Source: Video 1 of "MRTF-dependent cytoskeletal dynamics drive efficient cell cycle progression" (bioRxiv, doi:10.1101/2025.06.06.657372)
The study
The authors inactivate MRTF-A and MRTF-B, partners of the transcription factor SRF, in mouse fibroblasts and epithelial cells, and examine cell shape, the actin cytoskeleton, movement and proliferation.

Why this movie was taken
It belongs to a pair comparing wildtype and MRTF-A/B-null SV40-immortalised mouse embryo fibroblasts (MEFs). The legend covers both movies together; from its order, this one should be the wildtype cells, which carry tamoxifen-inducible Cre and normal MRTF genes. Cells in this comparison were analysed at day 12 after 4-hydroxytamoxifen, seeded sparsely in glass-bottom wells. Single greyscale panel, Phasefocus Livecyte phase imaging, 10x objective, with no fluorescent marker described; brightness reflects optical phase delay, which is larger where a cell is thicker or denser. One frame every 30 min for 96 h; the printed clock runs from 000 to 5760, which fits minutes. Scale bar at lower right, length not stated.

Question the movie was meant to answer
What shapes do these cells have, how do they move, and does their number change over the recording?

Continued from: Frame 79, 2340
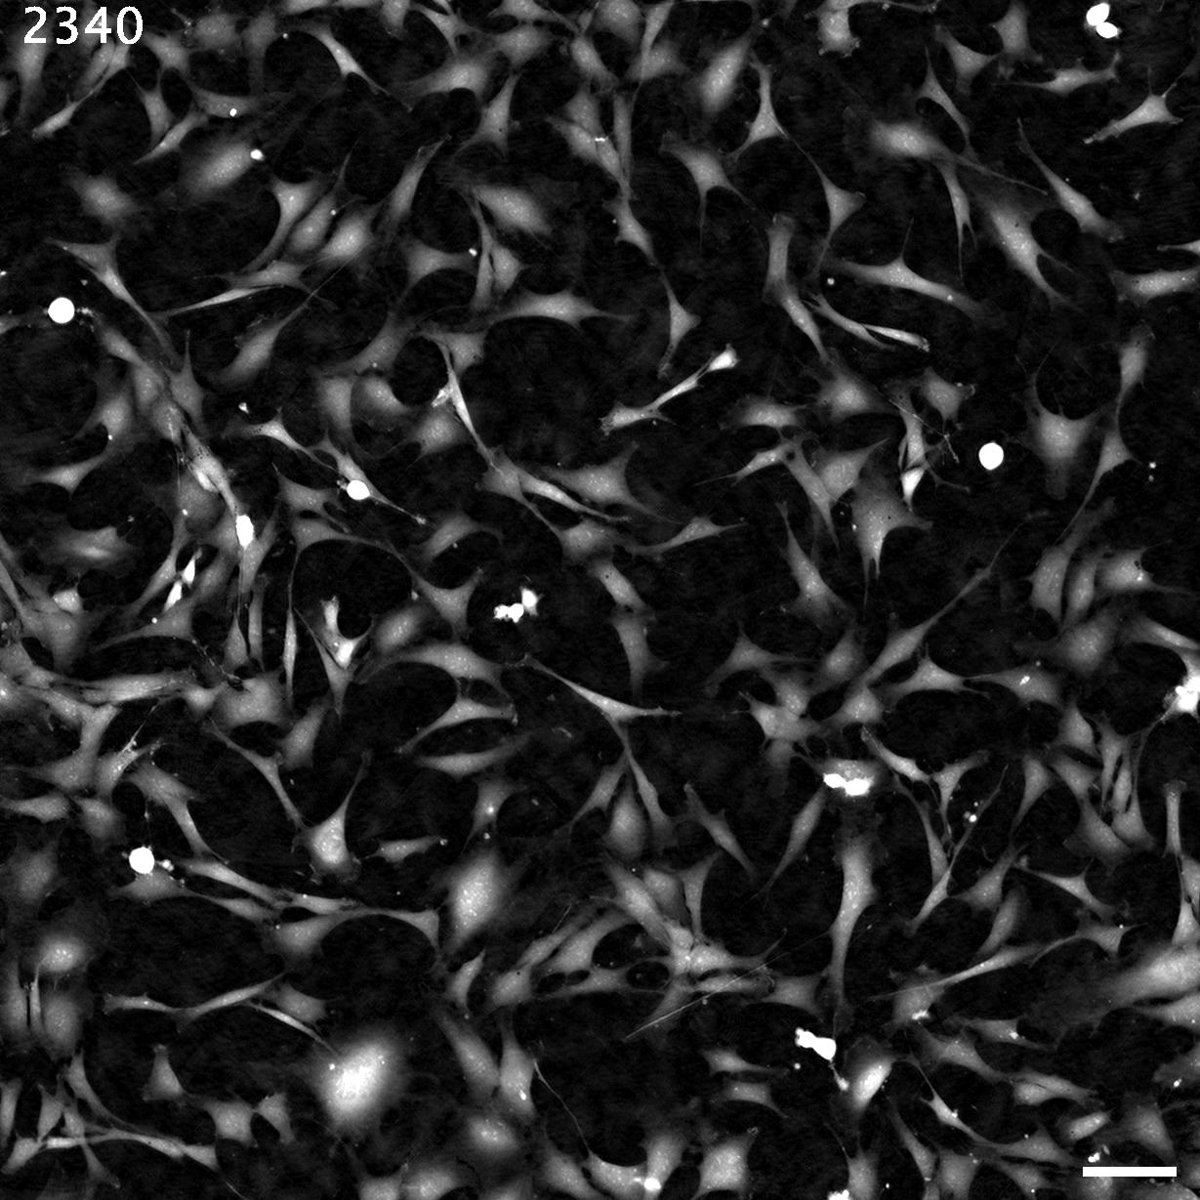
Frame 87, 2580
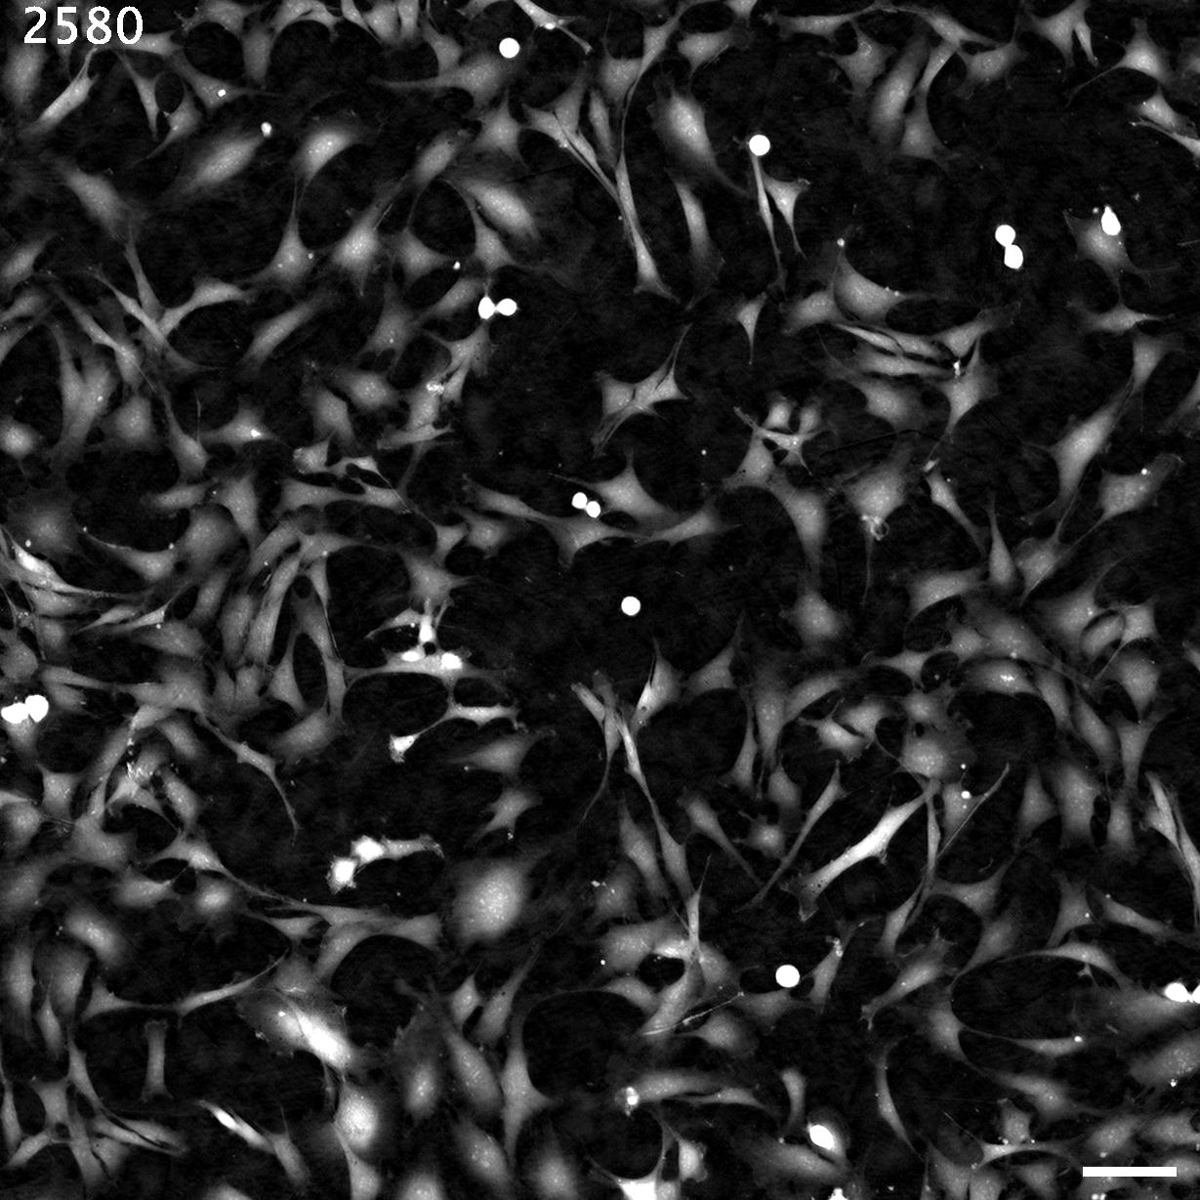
The large lower-left fibroblast enters mitosis and divides, so its cycle has been long but not blocked. It draws in to a dense, tapered body by clock 2370 and is a smooth sphere by 2400–2430, with about five times the projected area of a typical mitotic cell here, or just over twice the diameter. It is slightly elongated at 2460 and a clear two-lobed pair by 2490, aligned with the fibres still attached at its ends. It then flattens into two large, apparently separate cells by 2580. Cortical actomyosin can therefore round and cleave even this very big cell. If it is polyploid, weakened p53 and Rb checkpoints probably let it keep cycling, though phase contrast cannot show how its chromosomes segregated.

Ordinary cells follow the same sequence: up and to the right of it, the spindle that had slid along its leading process is dense at 2430, round at 2460, paired by 2490–2550 and respreading by 2580. At least four other touching pairs are present at 2580, so proliferation remains brisk. The granular corpse is handed on as its carrier's daughters spread, and ends against neighbouring cells. Spindle and triangular cells still crawl between large gaps.

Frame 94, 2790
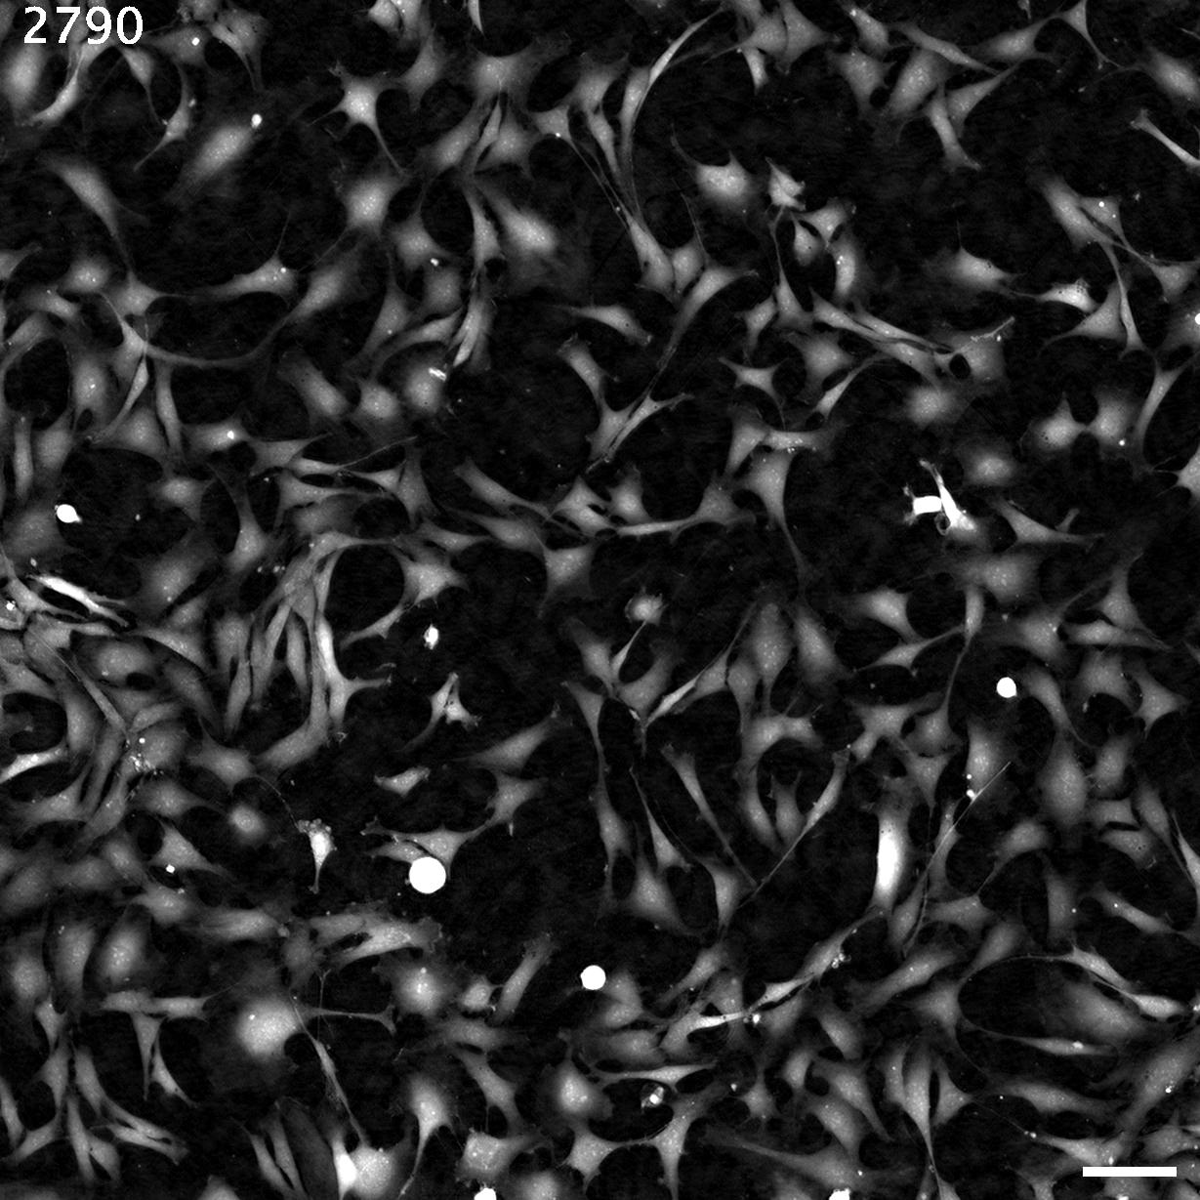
The second of the two original giants enters mitosis here but has not yet cleaved. To the upper right of its recently divided partner, it is broad at clock 2640, a smooth sphere by 2670, and still one at 2790. Ordinary cells move faster: all four single spheres present at 2580 look paired or lobed by 2610–2640. Two hours without cleavage make a mitotic delay probable, perhaps because extra chromosomes or centrosomes slow spindle assembly, although death remains possible.

On the right, a dense spindle at 2610 is round at 2640–2670, paired by 2700 and two spread neighbours by 2790. Below it, another large spindle is equally dense at 2610 but broadens into a flat triangle by 2670 and contracts again by 2790, so dense contraction does not by itself announce mitosis. Near the left cluster, another sphere at 2700 pairs by 2730 and respreads by 2760. Adhesions are thus rebuilt promptly after cytokinesis, and the first giant's large daughters also keep flattening.

The small, ragged body beside that cluster is the corpse carried by earlier cells, left on open ground from 2640 as they pull away. Despite the divisions, large gaps remain and crawling cells stay spindle-shaped or triangular.

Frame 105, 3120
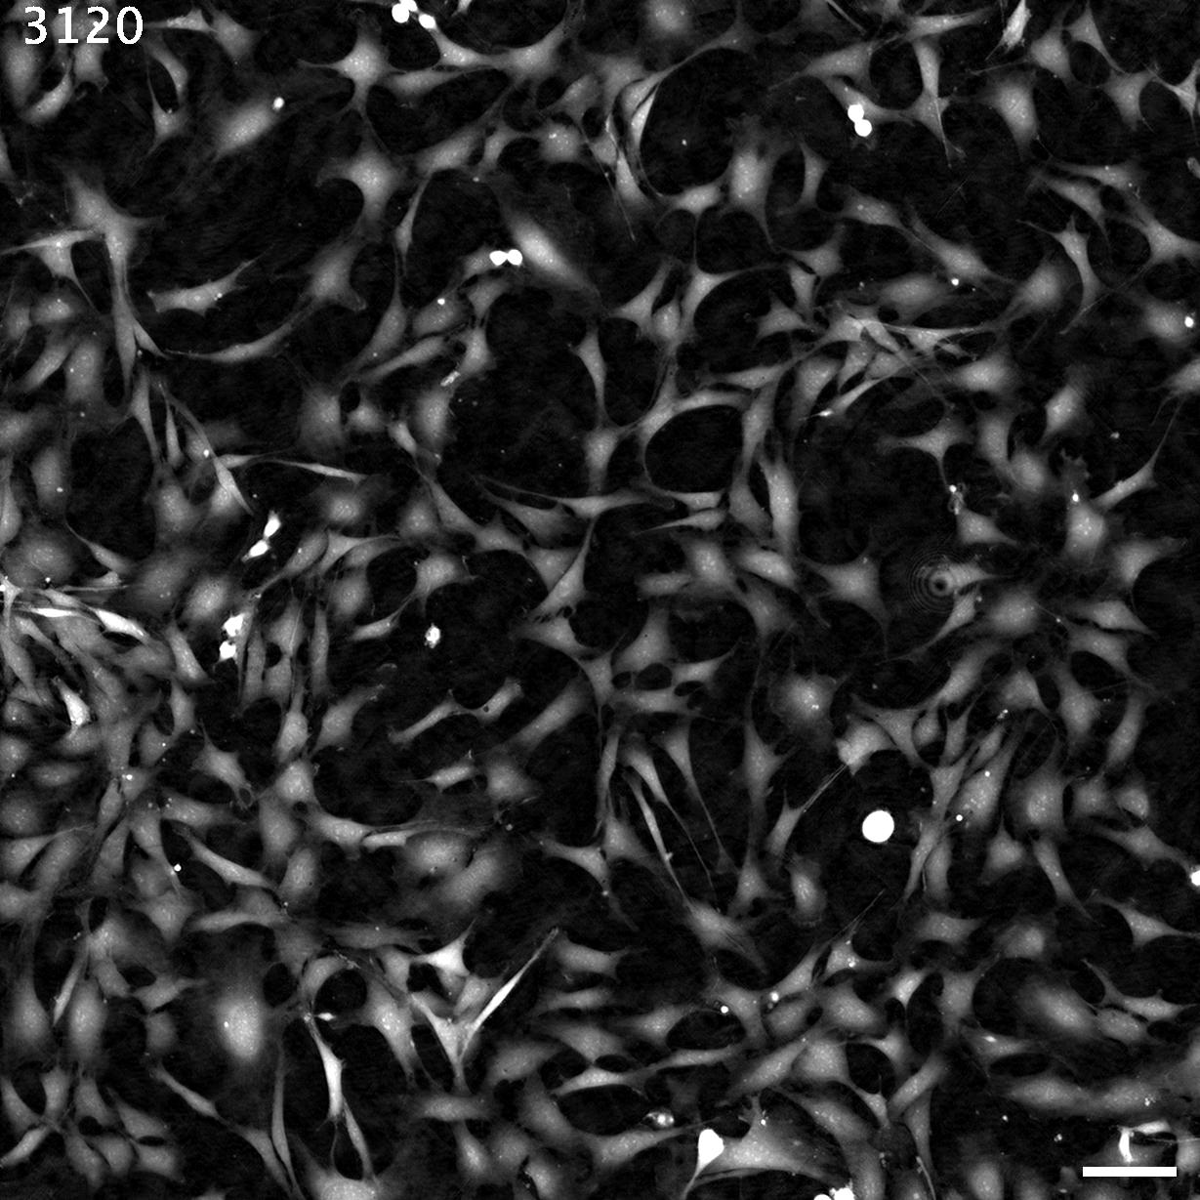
The giant fibroblast held as a sphere at clock 2790 leaves its rounded state, so it was in delayed mitosis rather than dying, but it exits abnormally. At 2820 it bulges into unequal lobes; by 2850 it is compact again, and it sends out flattening margins from 2880. From 2970 to 3120 a cleft separates a rounded body from a curved one, yet no rounded, cleaved pair ever forms, and the cleft is narrowing by 3120. A failing furrow that will leave one binucleate cell is the likeliest reading; two daughters lying against each other remain possible.

To its right, the other large fibroblast, dense and elongated at 2790–2820, spreads into a broad triangle by 3000 and then rounds up by 3060, staying spherical at 3120. Cortical tension and adhesion release can evidently remodel even a fully spread big cell within an hour.

Ordinary cells keep cycling: in the left cluster one cell is a pair at 3030 and spreading by 3090, another is a sphere at 3060–3090 and a respreading pair by 3120, and fresh touching pairs appear in the upper field. Local density there rises and neighbours lie side by side, yet gaps persist and crawling continues. The small corpse stays unchanged.

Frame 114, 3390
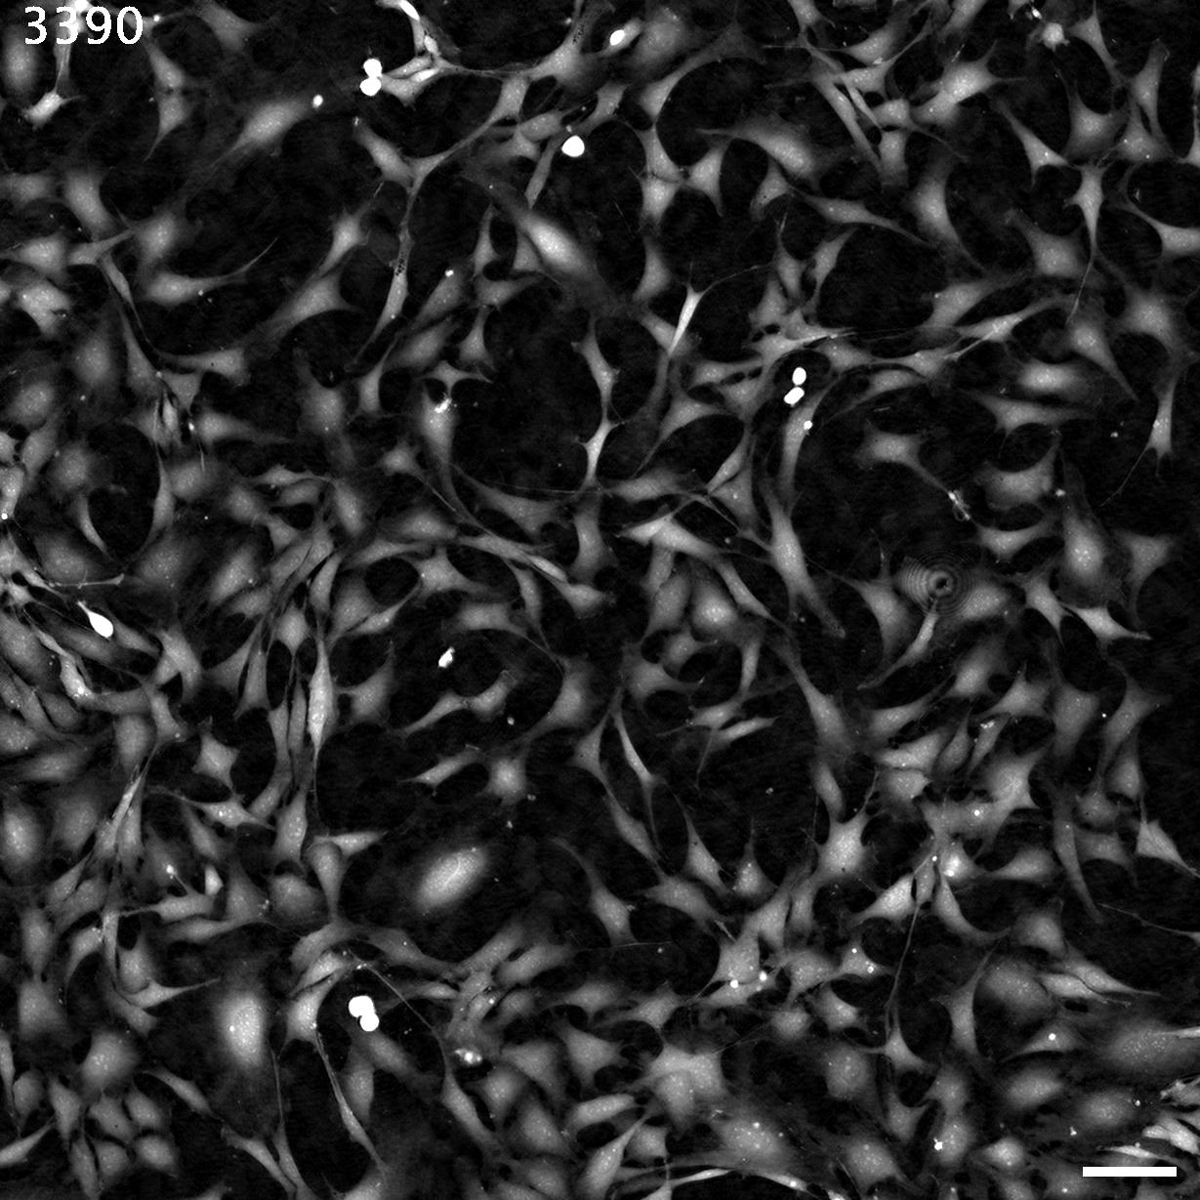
The large fibroblast that rounded up at clock 3060 divides into two. By 3150 the sphere is two big lobes, one with a small knob that still protrudes at 3180 and is probably a bleb or process remnant. By 3210 both lobes have become crescents that curve around a shared gap, touching at their ends. They spread apart as the gap widens, are joined only by thin strands by 3300, and are two separate, single-bodied cells by 3390. Even this big cell therefore completes a bipolar cytokinesis, about an hour and a half after rounding.

Ordinary divisions are also quick. Near the centre, a tailed cell is round by 3180, paired by 3210 and spreading by 3240; three spheres at 3360 are all pairs by 3390.

In the lower left, a dense diagonal spindle at 3120 rounds by 3150 and is paired by 3180, but its products stay compact and piled on their neighbours until about 3330 before flattening. A granular body appears nearby only at 3390, so it is probably a corpse drifting in. The giant's two bodies have merged into one dense ellipsoid by 3180, holding most of its pre-mitotic optical mass, which favours failed cytokinesis. Occupancy rises, but gaps and spindle shapes persist.

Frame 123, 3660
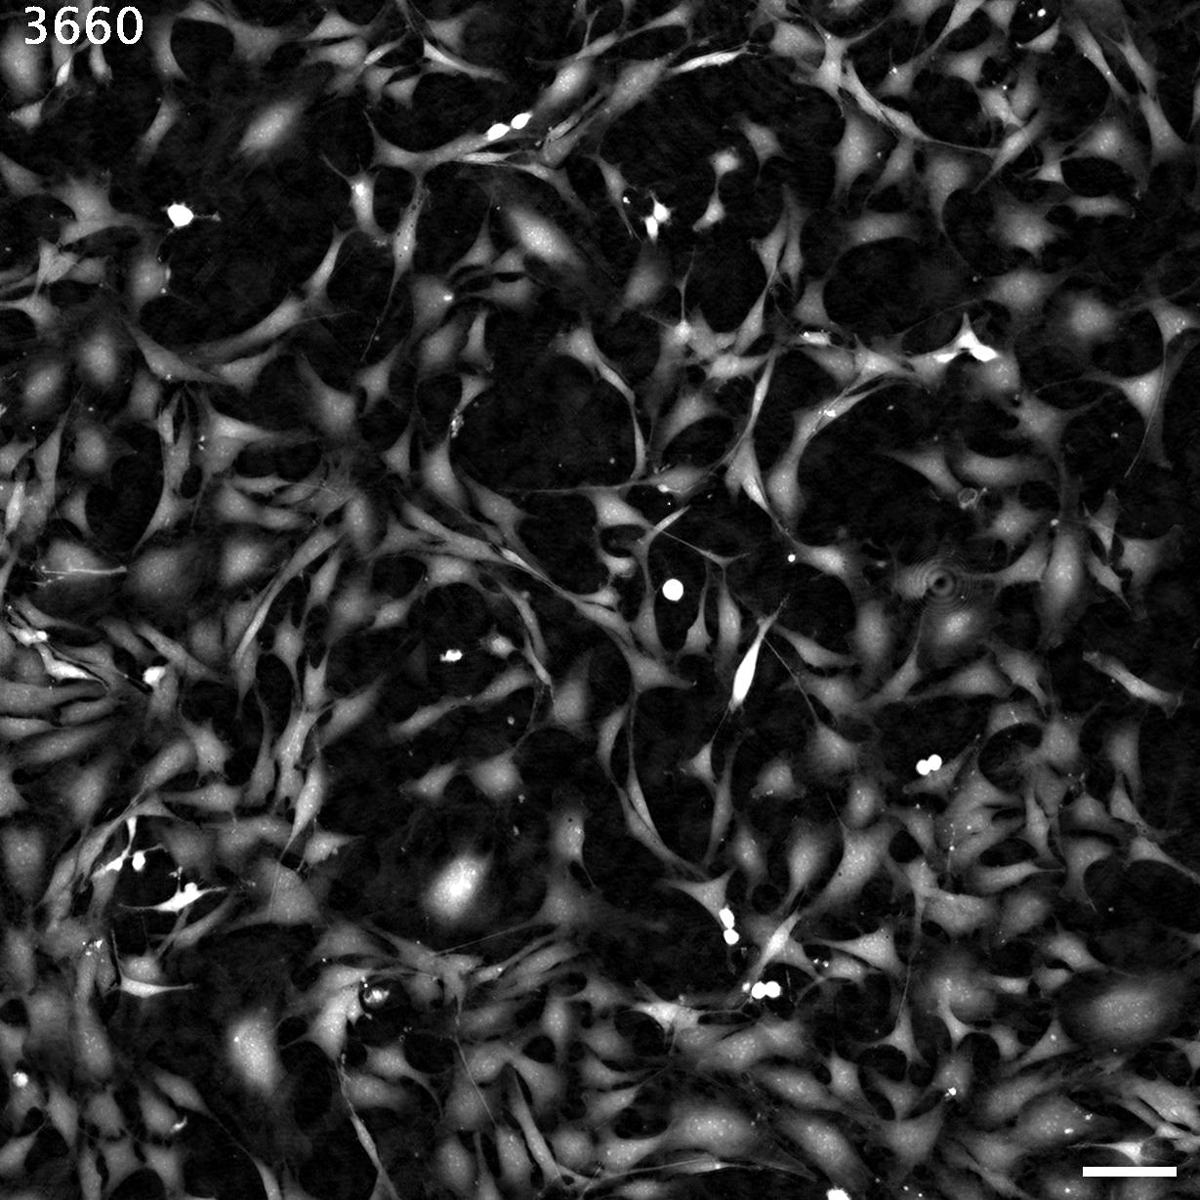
The fibroblasts are dividing at a high asynchronous rate, and mitotic entry remains quick despite growing contact with neighbours. At the lower right, a tailed teardrop cell at clock 3540 is a sphere by 3570, a pair by 3600, and no longer rounded there by 3660. A neighbour runs about 30 min ahead. Farther left, a narrow spindle at 3600 is replaced by a touching pair at 3660, so adhesion release, rounding and cleavage probably all fit within an hour.

To the right, a large spread cell contracts to a star at 3450, is a sphere by 3480 and is two-lobed by 3540, with lobes parting and flattening from 3570: another orderly bipolar division. The dense ellipsoidal giant stays undivided, still consistent with failed cytokinesis, and the ragged corpse remains condensed.

Cells on the left and upper side increasingly lie in parallel strands, probably through contact guidance between neighbours. Rounded gaps persist between them, so these mesenchymal cells still do not close into a sheet.

